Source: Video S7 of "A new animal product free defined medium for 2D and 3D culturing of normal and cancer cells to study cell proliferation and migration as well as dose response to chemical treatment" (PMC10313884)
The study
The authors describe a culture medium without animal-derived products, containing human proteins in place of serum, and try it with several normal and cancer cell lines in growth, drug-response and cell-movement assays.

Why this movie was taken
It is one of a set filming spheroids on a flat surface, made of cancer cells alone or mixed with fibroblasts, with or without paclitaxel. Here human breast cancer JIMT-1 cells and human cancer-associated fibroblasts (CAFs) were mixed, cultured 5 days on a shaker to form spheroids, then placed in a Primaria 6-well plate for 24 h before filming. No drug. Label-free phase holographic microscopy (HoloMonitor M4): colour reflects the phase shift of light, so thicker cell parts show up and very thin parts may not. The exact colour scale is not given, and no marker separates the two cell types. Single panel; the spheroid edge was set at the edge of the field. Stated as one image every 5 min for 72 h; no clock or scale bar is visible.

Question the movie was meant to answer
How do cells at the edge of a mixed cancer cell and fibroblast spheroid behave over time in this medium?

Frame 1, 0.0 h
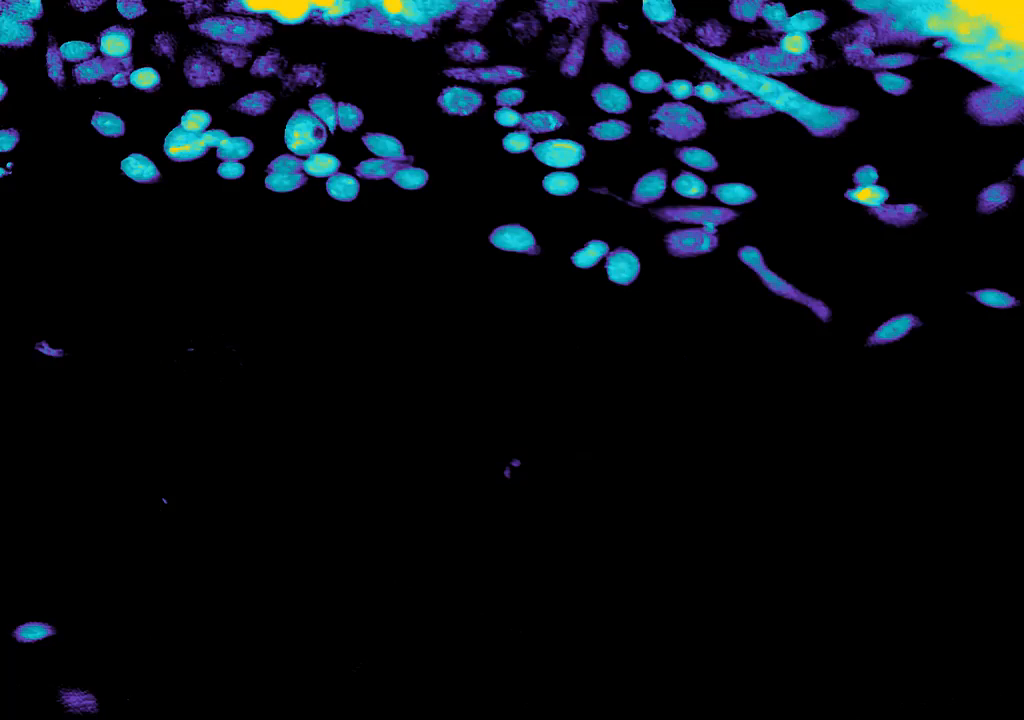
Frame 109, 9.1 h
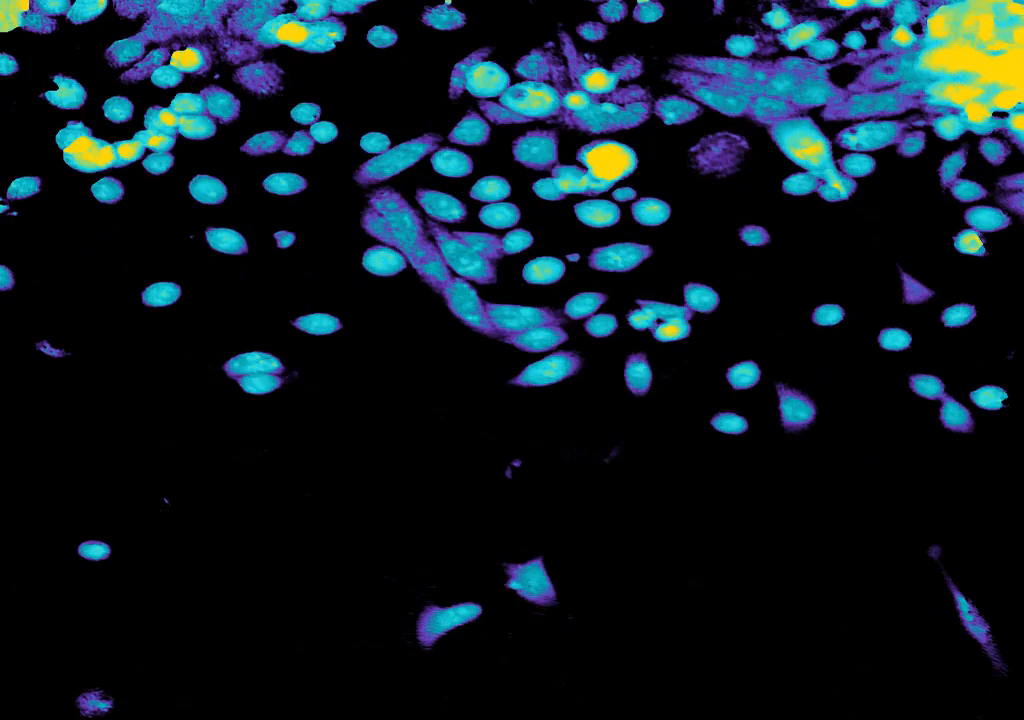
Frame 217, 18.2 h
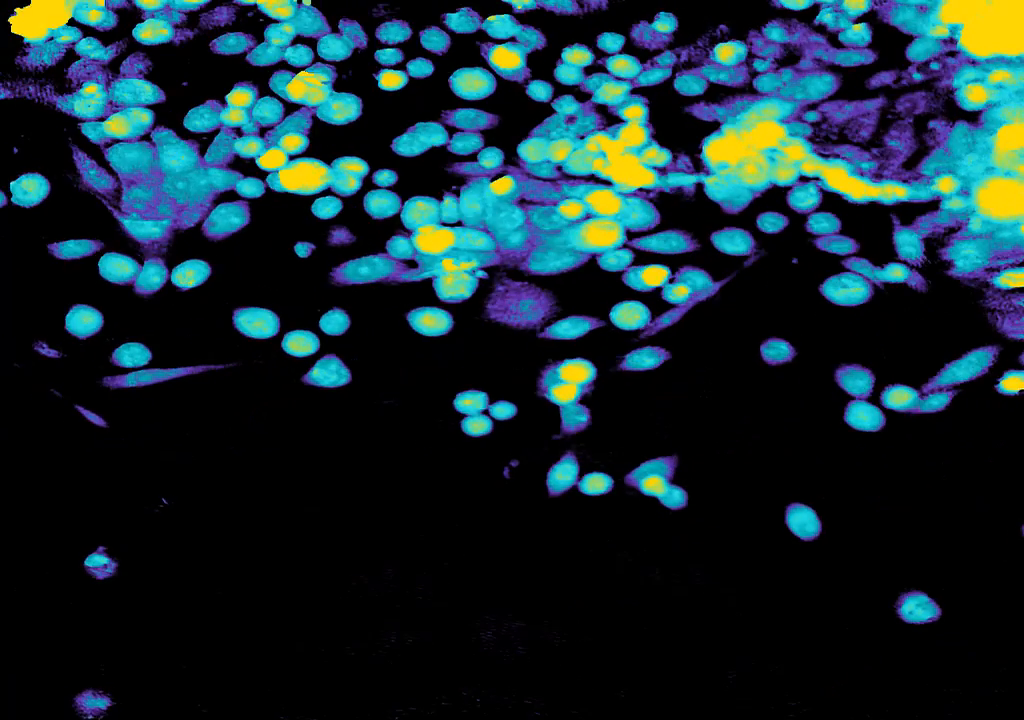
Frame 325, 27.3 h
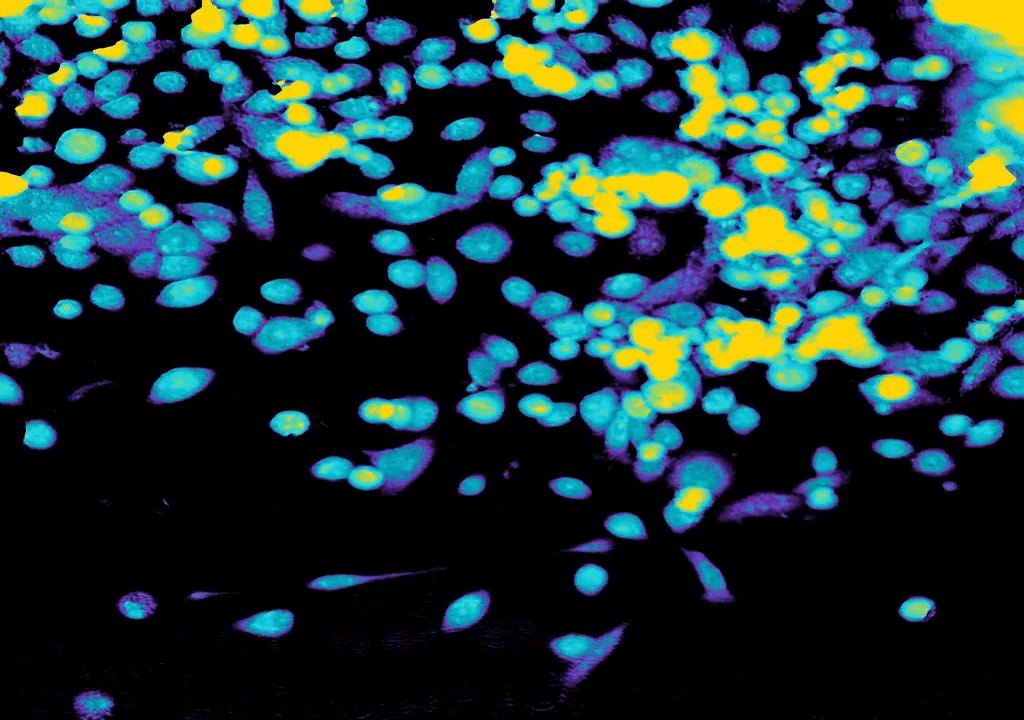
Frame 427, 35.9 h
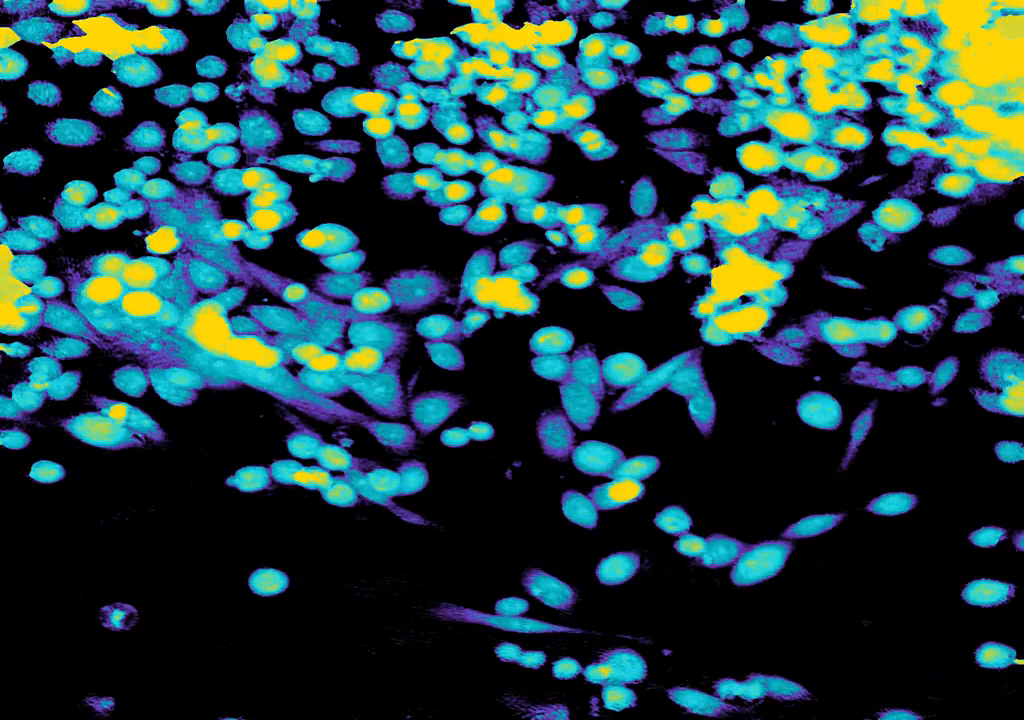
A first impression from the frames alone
A torn-off, fan-shaped piece of cell appears to keep crawling outward after it separates from its parent body. Seen: at 8.2 h a thick cell extends a narrow strand ending in a fanned tip. At 9.1 h a thin triangular piece stands alone farther out. At 10.3 h a similar triangle lies farther along nearly the same line, roughly two more oval-cell diameters away, while the thick parent stays near the margin. The piece looks thinner than neighbouring cells and shows no thick centre. Known: anucleate keratocyte and fibroblast fragments can crawl with their own actin network. Inference: traction severed a self-propelled cytoplast. It could carry membrane and cytoplasm away from the spheroid, which the background does not mention. Note 1 reported only the tearing, not the later displacement.

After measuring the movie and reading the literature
A thin cell piece crawls ahead, perhaps tethered
In one event at the edge of a mixed tumour and fibroblast spheroid, the thin fan-shaped front of a large cell kept moving outward for over two hours after its link to the cell body vanished from view, but the same movie shows that such links can vanish from the display and come back.

What could not be tested comes first: whether the neck broke, and whether the piece has a nucleus. The video is thresholded colour with no marker, and the one available test for a tether failed its control.

What is seen, in one event, is this. At the spheroid margin a large thick cell pushes out an arm that opens into a thin fan. The fan advances, the body stays, and the arm draws out into a beaded thread. From about 9 h the fan appears alone on open ground and carries on outward until it leaves the field about 2.5 h later.

The movement is real. It is one object in every decoded frame, covering about 166 px by fr 135 while fixed debris shifts 2 px or less. It keeps pace with 13 neighbouring cells and runs straighter than they do. At first it is much thinner than cells and has about a third of a typical object's signal.

Separation is not established. At 9.1 h it is unlikely: a bead of signal still lies on the joining line at fr 115 and the parent keeps a stub pointing at the piece to fr 117. From fr 127 the line is empty except for a crossing cell, and the parent is blunt. That fits a break. But elsewhere in the same movie a swollen tip, plainly part of a cell at fr 313, shows an empty gap growing to 104 px and is joined again at fr 341-347. The link was out of sight for about 2 h. Of three isolated-looking pieces with a cell to join, two later joined one visibly; this one left the field first. The authors themselves note that very thin cytoplasm is not seen.

Another measurement goes against a sealed fragment. Its visible signal is steady to fr 113, then rises about 1.6-fold by fr 129, while neighbours change about 5%. Inflow through a hidden neck would explain this; so would thin lamella gathering into view, as the control tip's signal also varies.

I put a hidden tether slightly ahead of a break (about 48% to 40%). If it broke, the kind of event is known: the nearest paper opened shows an enucleate patch shed by a migrating C. elegans leader cell, and enucleated cells are known to migrate. New would be only one undrugged case at this kind of margin. The source text, Figs 5 and 6 and the supplement passages do not mention it, and no clear repeat appears in S4, S5 or S8. Raw holograms, or membrane and nuclear labels, would settle it.

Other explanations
1) Hidden tether: a living cell arm whose neck is below the display threshold, about 48%. For: a tip continuous with its cell at fr 313 shows a gap of 16 px at fr 315, rising to 104 px at fr 329, with values down to 0, still 64 px at fr 339, and is joined again at fr 341-347: about 2 h of false separation. Also the bead, stub, tail direction, rise in signal, and the authors' statement that very thin cytoplasm is not seen. Against: longer total gap, loss of the parent's stub. Caveat: the control could itself have broken and re-met the cell; continuity before and after makes that less likely.
2) A thin whole cell drawn out of an overlapping pair, about 10%. For: the centre thickens to level about 10. Against: the fan grows from the parent's own tip at fr 89-95.
3) Drift, debris or two different objects, about 1%: rejected by the continuous track and fixed debris.
4) Recoil or passive carriage, about 1%: steady travel away from the parent for over 2 h.
The rise in signal may instead be thin lamella gathering into view: the control tip also varied, 911 to 1,820.

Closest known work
Nearest opened: PMC10723291 (passages). In C. elegans with Rac-pathway loss, a migrating leader cell fragments; an enucleate patch, first joined by a filament, can lead gonad outgrowth. Same: a piece on a filament separates and advances. Differs: mutant, in vivo, pushed by germ cells, with nuclear and membrane markers proving fragmentation.
PMC7500557 (passages): cites earlier work that the nucleus is dispensable for 1D and 2D migration; studies deliberately enucleated cells. 
PMC2645504 (passages): model of cytofission; cites multinucleate cells torn apart by several leading edges, and moving keratocyte fragments.
Not opened, abstract only: PMC5206284 (lamellipodial fragment model), PMC13419584 (motile anuclear neutrophil cytoplasts), PMC12341899 (enucleated cell locomotion).
Left as new, only if the neck broke: one undrugged example at a tumour/CAF spheroid edge. No such report was found in 9 title/abstract searches.

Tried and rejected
Drift: 2 px or less. Spliced or repeated frames: even frame-to-frame difference, 1.1-1.4. Search for a tether with lowered threshold and line profiles: empty at fr 127-137, but the same test reads empty on the control link, so it decides nothing. Beads near the line at fr 119-125 lie close to passing cells and are not counted as tether. Candidate repeats: none convincing on inspection of every listed track. My earlier draft counted S4 as screened before its tracks had been looked at; they have been now. Return of the piece: not seen to fr 215. No micrometre scale assumed; parent cell type not assigned.

